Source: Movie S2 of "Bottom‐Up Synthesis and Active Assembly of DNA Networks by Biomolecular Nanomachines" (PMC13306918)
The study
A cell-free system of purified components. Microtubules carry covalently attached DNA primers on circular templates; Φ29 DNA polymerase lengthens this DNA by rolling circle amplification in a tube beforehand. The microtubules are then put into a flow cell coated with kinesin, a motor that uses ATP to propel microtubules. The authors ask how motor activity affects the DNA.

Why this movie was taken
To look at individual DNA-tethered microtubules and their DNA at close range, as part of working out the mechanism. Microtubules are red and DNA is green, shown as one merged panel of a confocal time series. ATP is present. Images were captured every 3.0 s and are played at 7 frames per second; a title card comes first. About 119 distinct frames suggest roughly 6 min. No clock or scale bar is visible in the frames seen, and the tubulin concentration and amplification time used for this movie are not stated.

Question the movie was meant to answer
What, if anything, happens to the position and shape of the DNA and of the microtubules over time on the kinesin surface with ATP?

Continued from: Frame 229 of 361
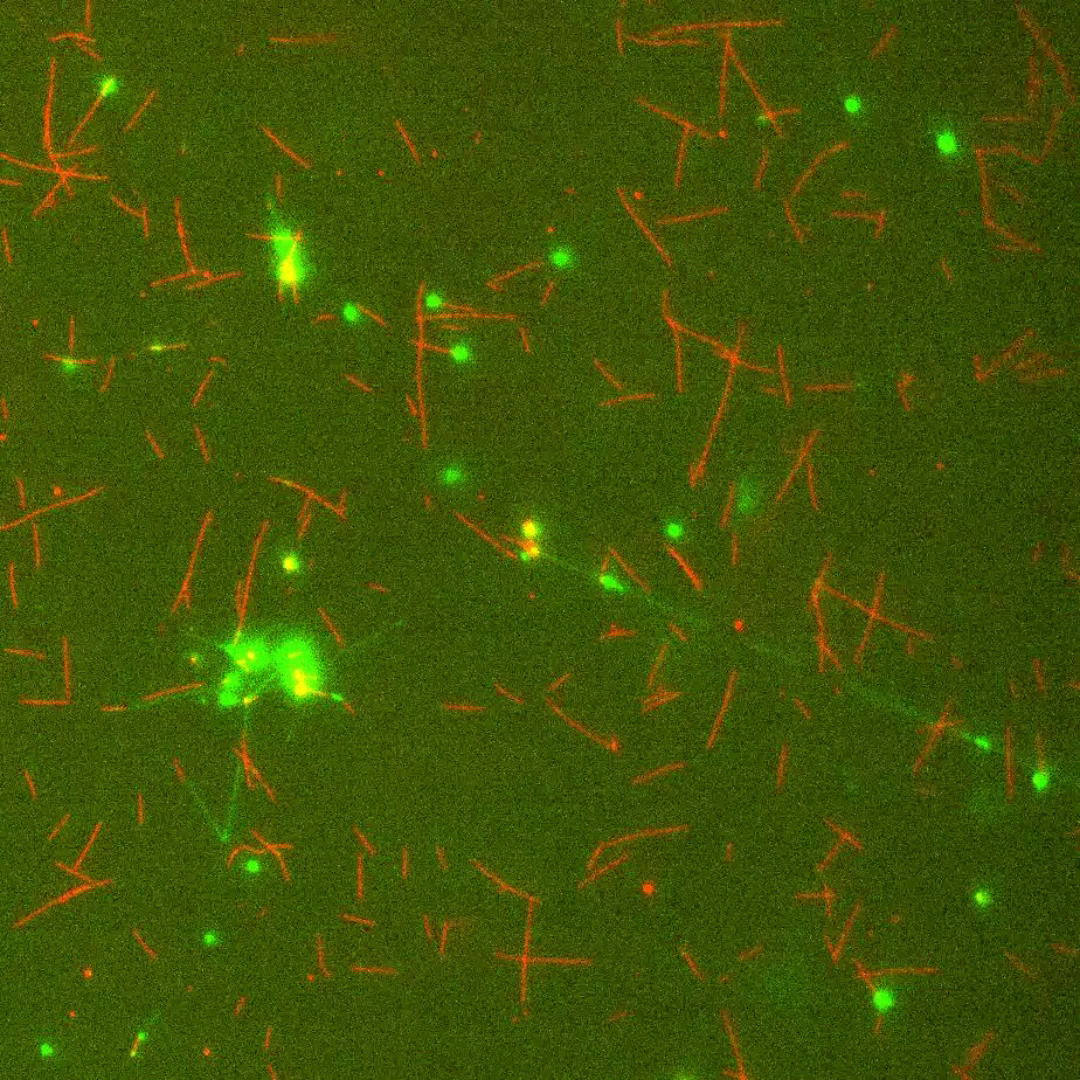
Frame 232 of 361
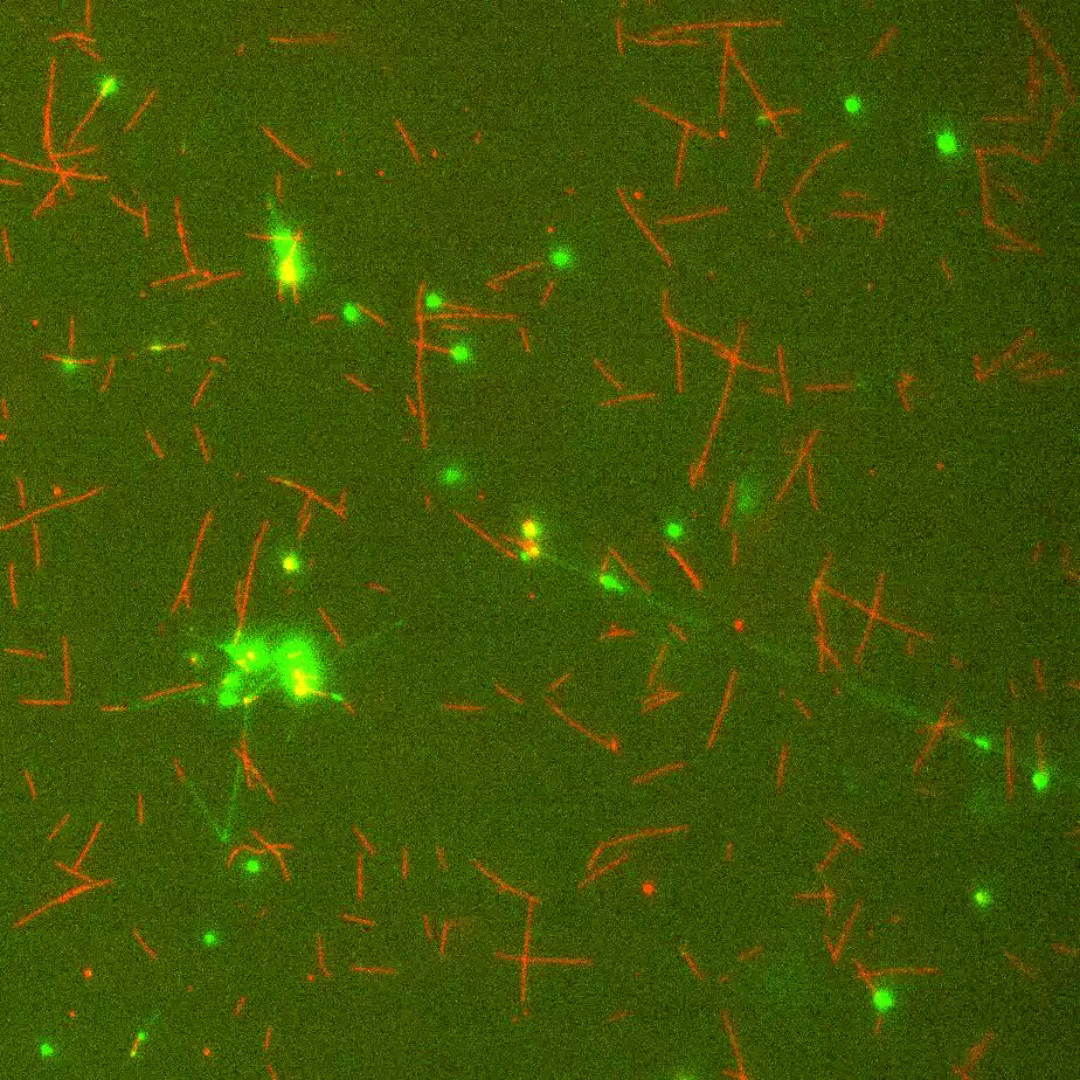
The system shows no further activity here, because this is almost certainly the previous exposure still on screen. DNA-free microtubules that had been gliding 1.5 to 2 µm per image have not advanced. The lightly loaded filament and its globule keep the same spacing, and even the blurred DNA coil that had just moved over 3 µm stays exactly in place, although thermal motion would shift it with or without ATP.

The long thread's span of about 45 µm, its motionless carrier and the cluster's sharp corner therefore say nothing about whether the carrier's slowing creep has now stopped. If DNA tension is approaching what the kinesins can pull against, the carrier should slow further while free neighbours advance in the next exposure. Adhesion of its globule to the glass would look the same, so only another slip, with recoil of the thread, would clearly favour tension.

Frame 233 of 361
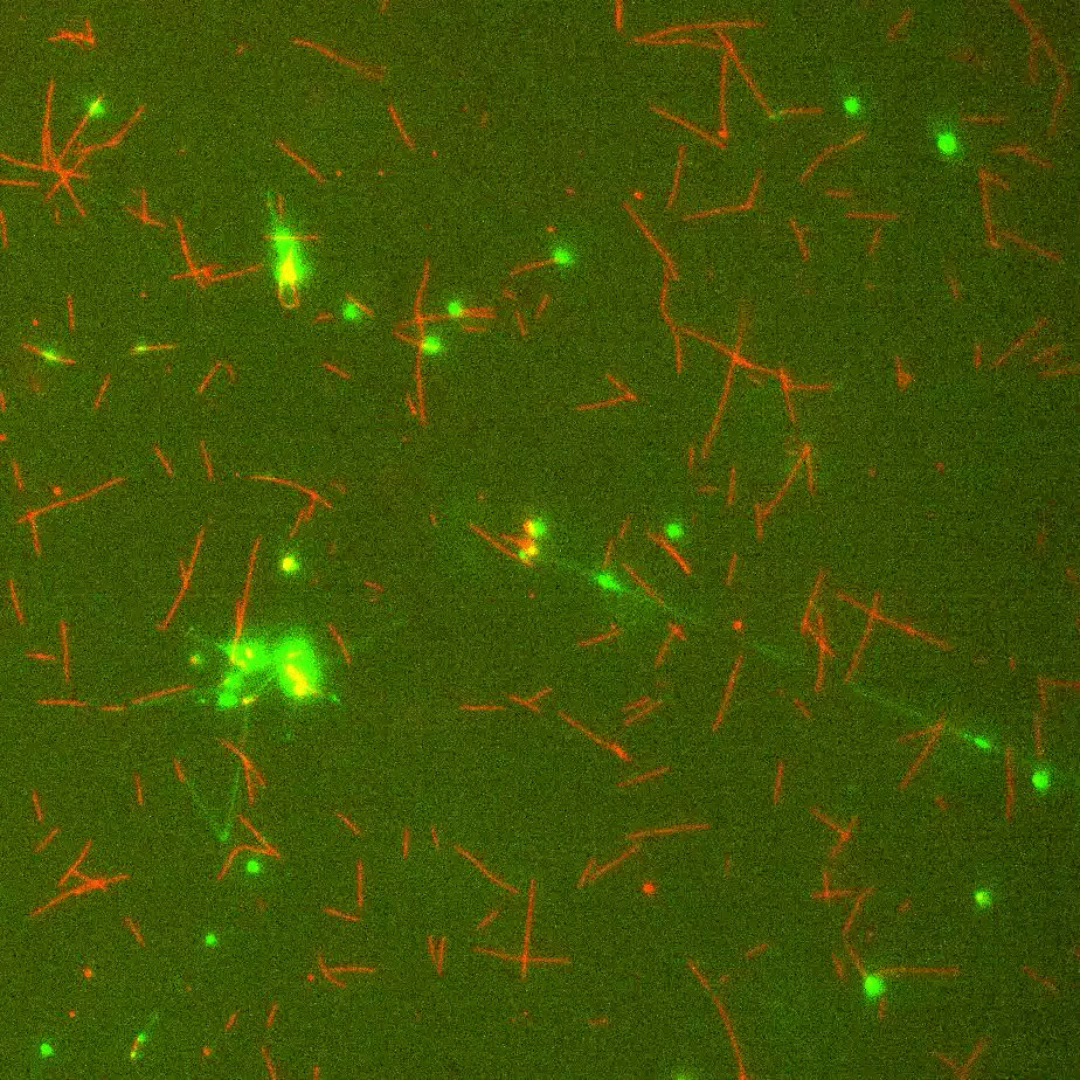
The carrier of the long DNA thread slows almost to a stop in this new image, probably 3 s, while the kinesins clearly remain active. Free microtubules slide about 1.5 to 2 µm, but the carrier, the middle globule and the far globule each shift by only about 0.1 to 0.3 µm, leaving the span near 45 µm. Motor force is probably balanced by DNA tension, adhesion or both; no recoil separates them. The compact globule beside the carrier shifts slightly off its tubulin-rich spot, as expected for a coil wobbling on a short tether.

Several compact DNA loads travel 1.5 to 2.5 µm with their microtubules, including the lightly loaded one near the comet, confirming that coils cost the motors little. Two blurred globules vanish from focus, as loose coils would.

At the comet, the filament that had come down along its axis is now bent into a tight hairpin beyond the blunt end. Kinesins would bend a microtubule in this way if they kept pushing it while the DNA held its tip or its middle. The cluster's corner stays fixed.

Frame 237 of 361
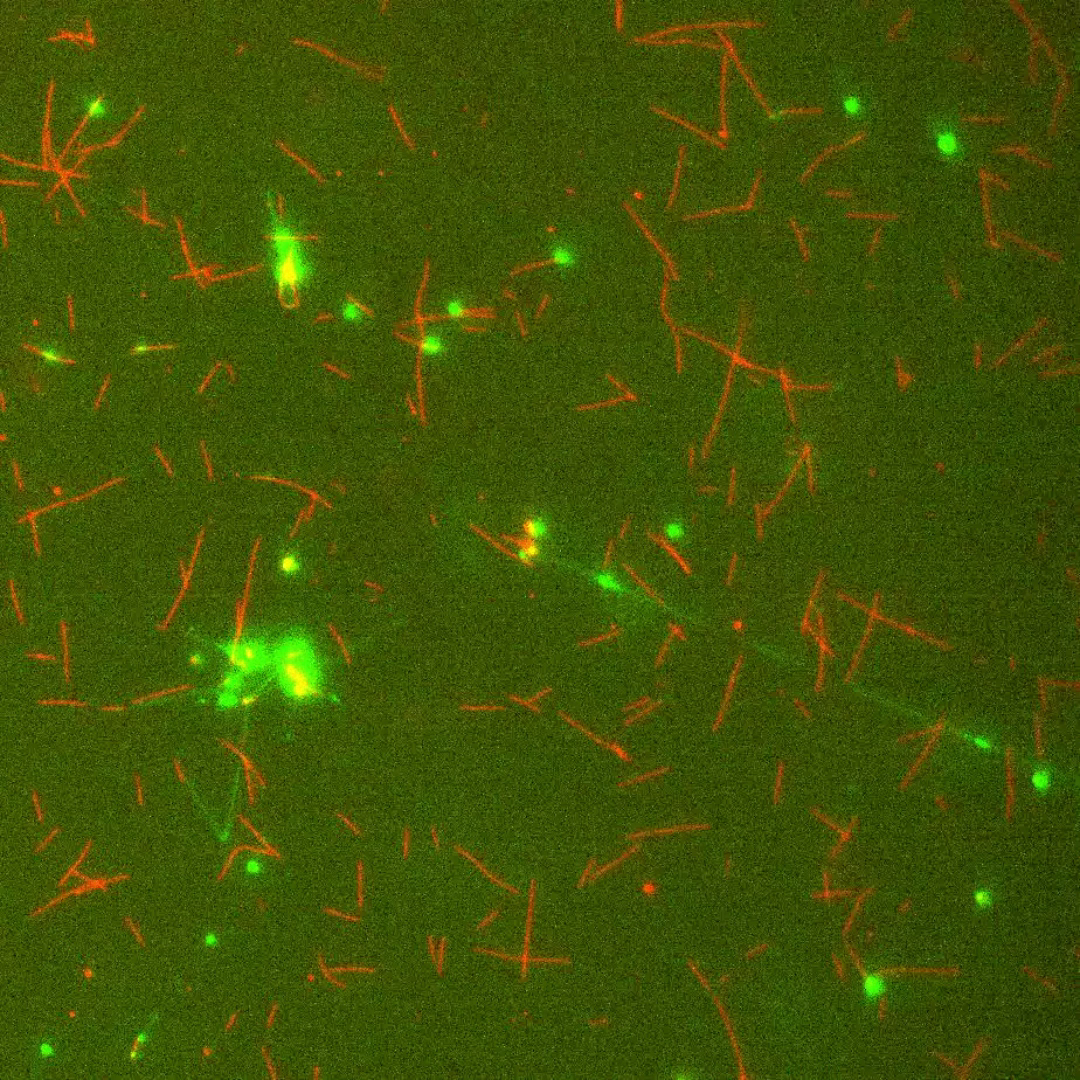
The system shows no new activity, because this is almost certainly the same exposure held on screen. DNA-free microtubules that had been sliding 1.5 to 2 µm per image have not advanced, compact DNA globules keep the same spacing from their carriers, and even the faint, blurred coil at the lower edge, which thermal motion alone should shift, is unmoved.

The long thread's unchanged span of about 45 µm therefore does not extend its carrier's stall beyond the one new image already counted, and the hairpin at the comet's blunt end gains no support as a filament bent by kinesins while held. The next new exposure can test both: a truly held microtubule should keep bending or turn around the DNA while free neighbours glide on, whereas one merely curving along its path should slide out of it.

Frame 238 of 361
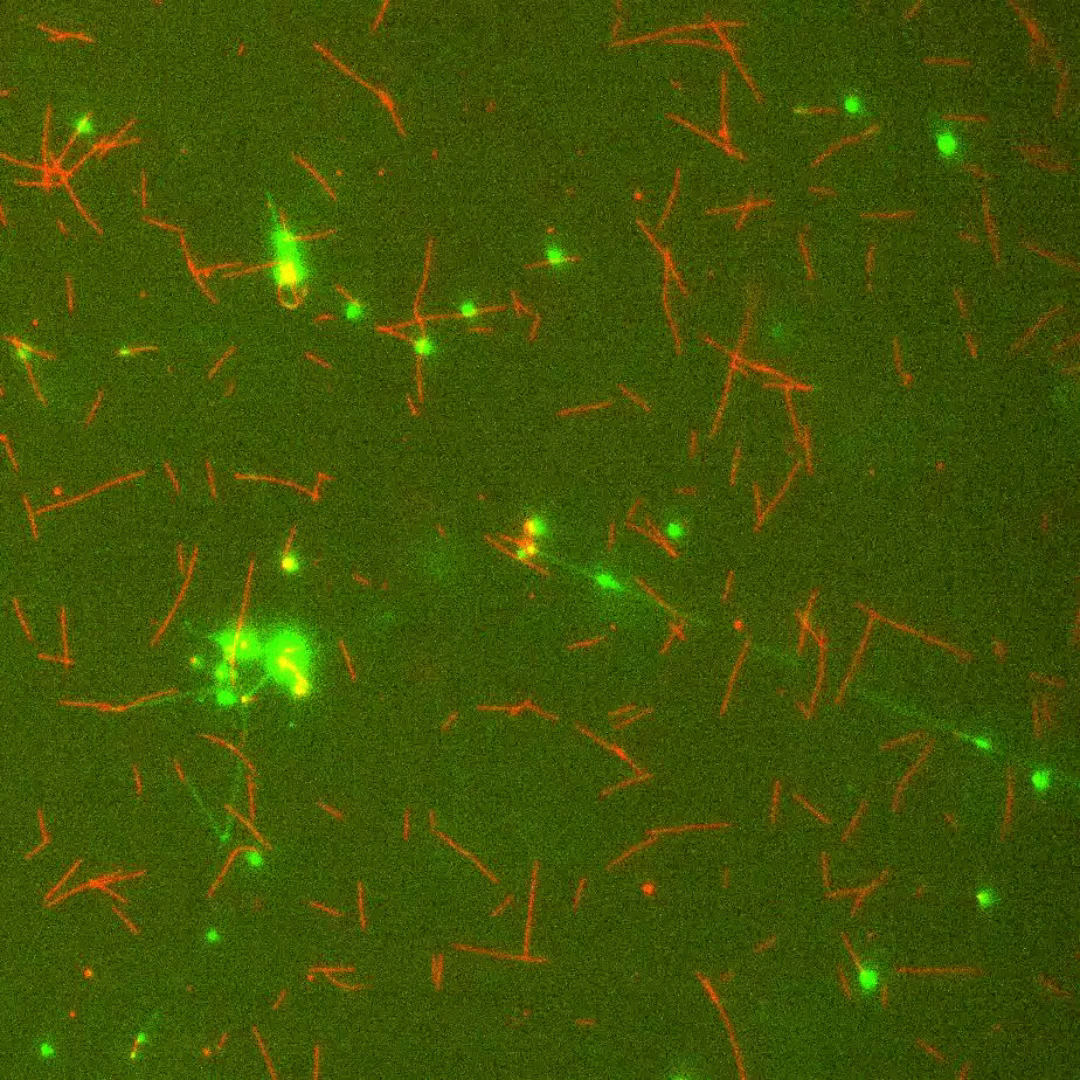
The kinesins keep driving unrestrained microtubules, which slide about 2 µm in this new image, probably 3 s, while the long thread's carrier stays nearly stalled for a second image, moving only about 0.2 µm. Its middle and far globules shift by no more than about 0.1 µm, so the contacts hold, though tension and adhesion remain unseparated.

The hairpin at the comet's blunt end passes its test: it opens into a rounder ring and its outer part curls up along one side of the DNA, instead of sliding away. This favours a held microtubule being bent by motors, although another filament may have joined it.

DNA contact alone does not stop gliding. One microtubule slides about 2 µm into the large cluster, and another passes a nearly stationary globule. Beside the large globule near the lower edge, a microtubule glides away and opens a gap of about 2.5 µm, so the two were probably not tethered; a different filament leads that globule. Other globules travel with their carriers, and the cluster's sharp corner remains fixed.

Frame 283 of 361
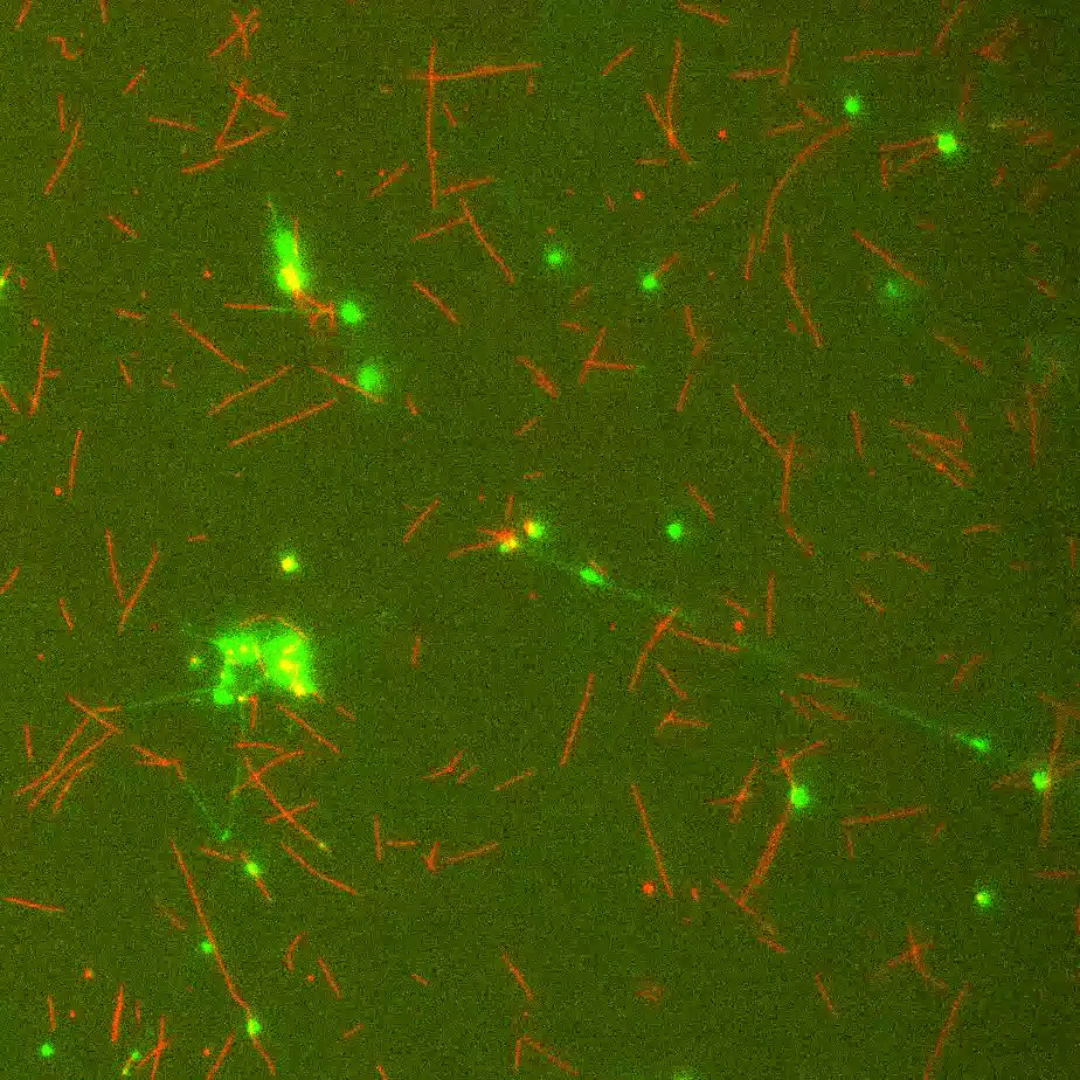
A microtubule now draws a DNA thread out of a fixed globule beside the comet, so the start of an extension is seen directly. Over roughly 30 s, it slides across the globule and leaves at about 2 µm per image. A thread then appears between them, about 5 to 7 µm long, while the globule stays put and the filament slows to about 1 µm per image. Free microtubules keep their speed, so the DNA probably resists this one filament's kinesins.

The long thread is loaded again. Its carrier first stays stalled, then creeps nearly 2 µm outward during the second half; the middle globule follows by about 1.6 µm while the far one shifts about 0.4 µm. The lengthening lies beyond the middle globule, and the segment next to the carrier does not change measurably. Below the cluster, the short DNA-carrying microtubule creeps about 1.7 µm and the two globules behind it about 1.2 and 0.9 µm. Such graded movement fits one stretched thread held toward the cluster.

A compact globule and the large one led by its own filament travel over 17 µm, near 0.6 µm/s. At the comet, the curled microtubule passes anticlockwise over the top and is then lost.

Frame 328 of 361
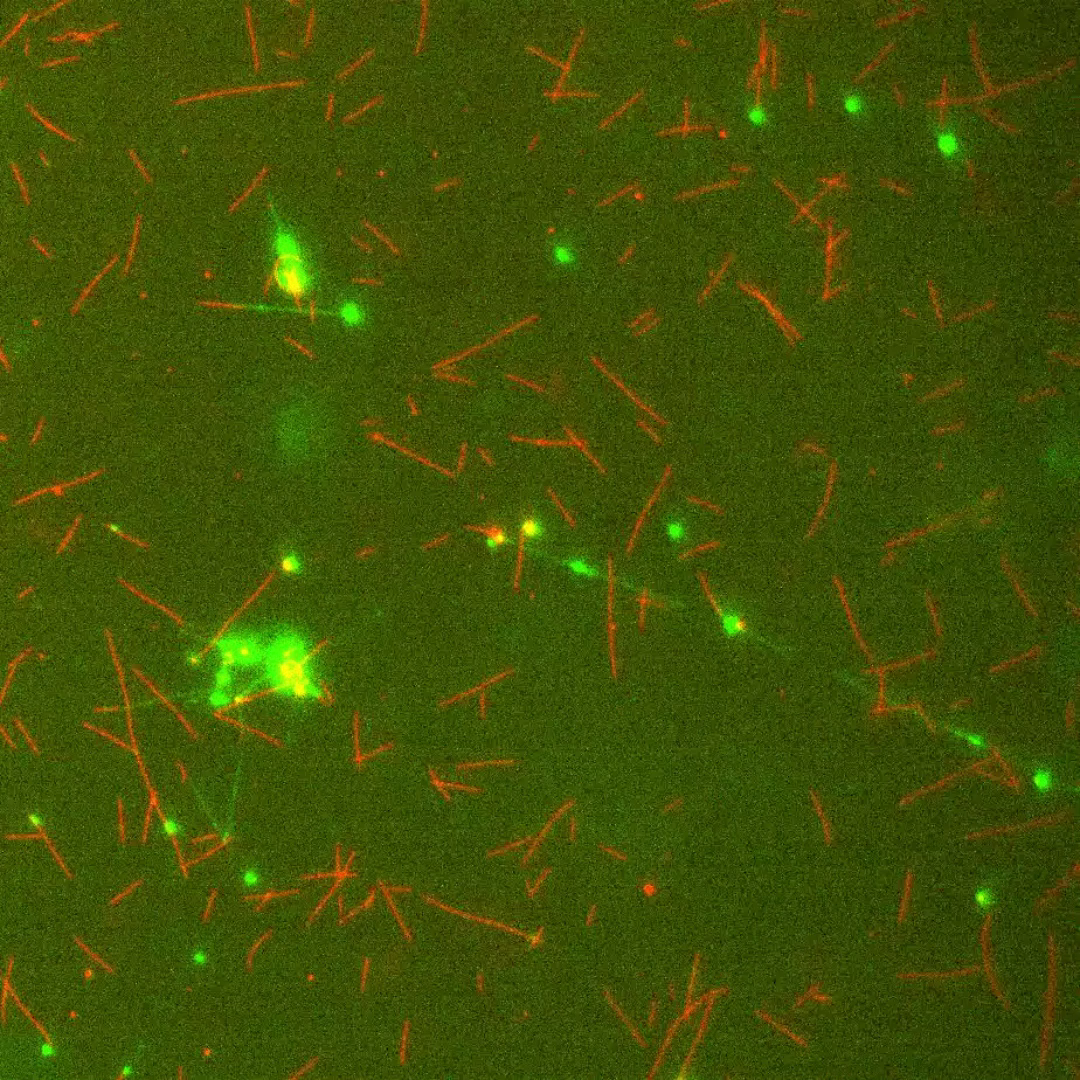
The kinesins keep loading the long DNA thread, but more slowly. Over roughly 30 s its carrier creeps about 1.2 µm outward, mostly in the first half, and the far globule shifts about 0.4 µm, so the span grows by nearly 1 µm. That slowing fits rising DNA tension, though adhesion could also hold the carrier.

The second thread, beside the comet, lengthens from about 7 to nearly 10 µm. Its microtubule creeps about 2.5 µm away while the DNA globule stays fixed, and its steps shrink from about 0.6 to 0.2 µm per image although free filaments still glide about 1.8 µm. The globule is probably surface-held, as the title claims, while motors draw out its tether against growing resistance.

Two compact globules travel 17 to 18 µm. The large one reaches the long thread, drops to about 1 µm per image and, in the last image, the thread's middle and far globules shift about 0.4 µm to the same side. The two have probably snagged, without visible breakage. Another globule blurs and wanders, probably released from its microtubule.

At the comet, a curved microtubule turns anticlockwise around the blunt end in about 25 s, near gliding speed, as expected for a filament held at one point.

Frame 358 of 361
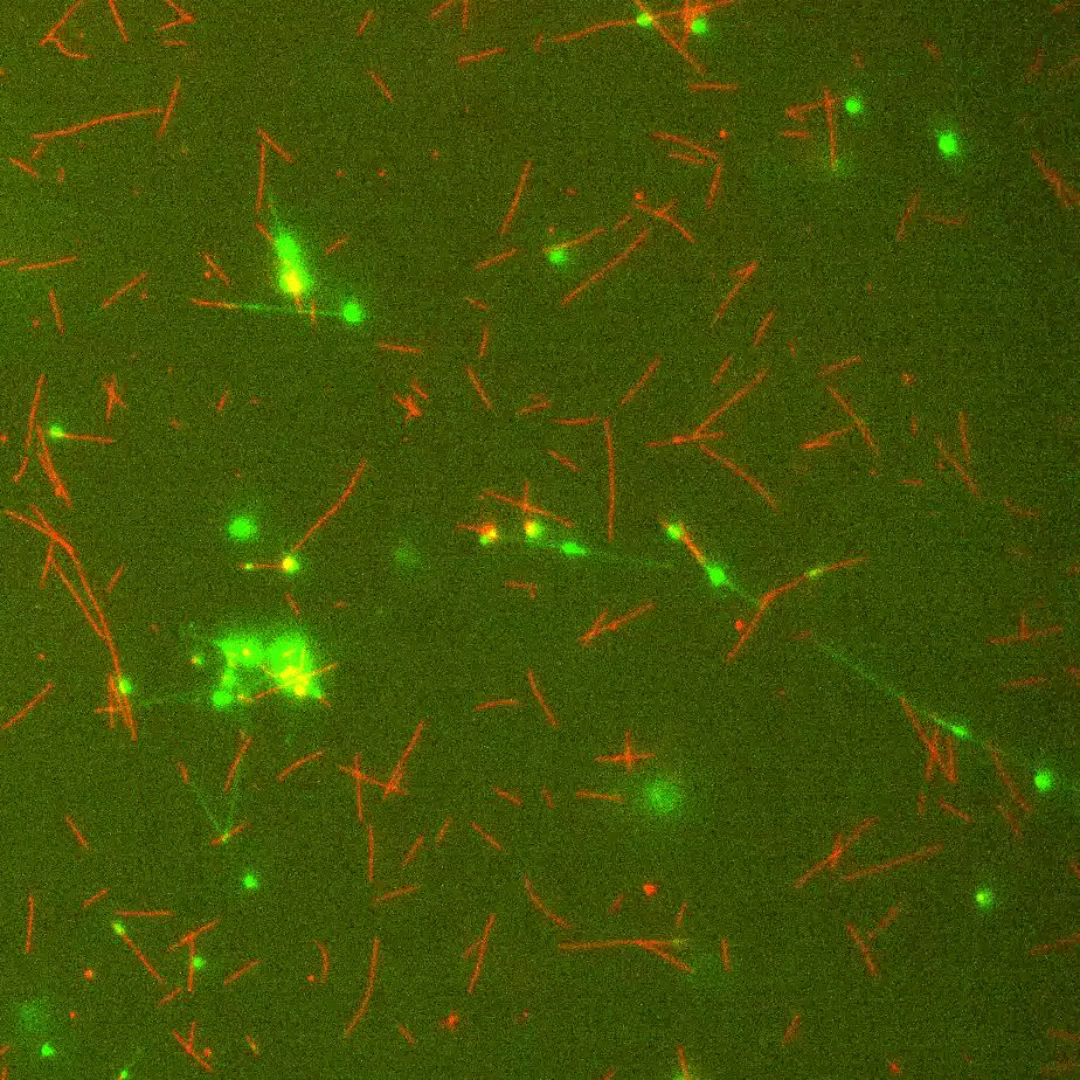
A travelling microtubule now pulls the long DNA thread out of line, showing that this stretch is not simply glued along the glass. The filament that brought a globule to the thread slides about 4.5 µm over roughly 20 s, less than half the free speed and slowing throughout, with its globule trailing. The thread bends toward that globule, so their DNA has probably tangled.

The pull spreads along the thread: the middle globule shifts about 1.8 µm to the same side, and the far globule is drawn about 1.8 µm inward. Beyond it, the distance to the outermost globule grows from about 7 to 9 µm because that globule stays fixed, probably as a surface contact. Faint DNA continues past it to the edge of the view, so it need not be the thread's last anchor. The carrier creeps outward by under 1 µm.

Beside the comet, the carrier drawing out the second thread advances only about 0.7 µm, so its loading has slowed, as rising tension would cause. The cluster's corner holds, while another compact load moves about 14 µm with microtubules. Blurred globules come into focus, probably loose coils diffusing toward the surface.

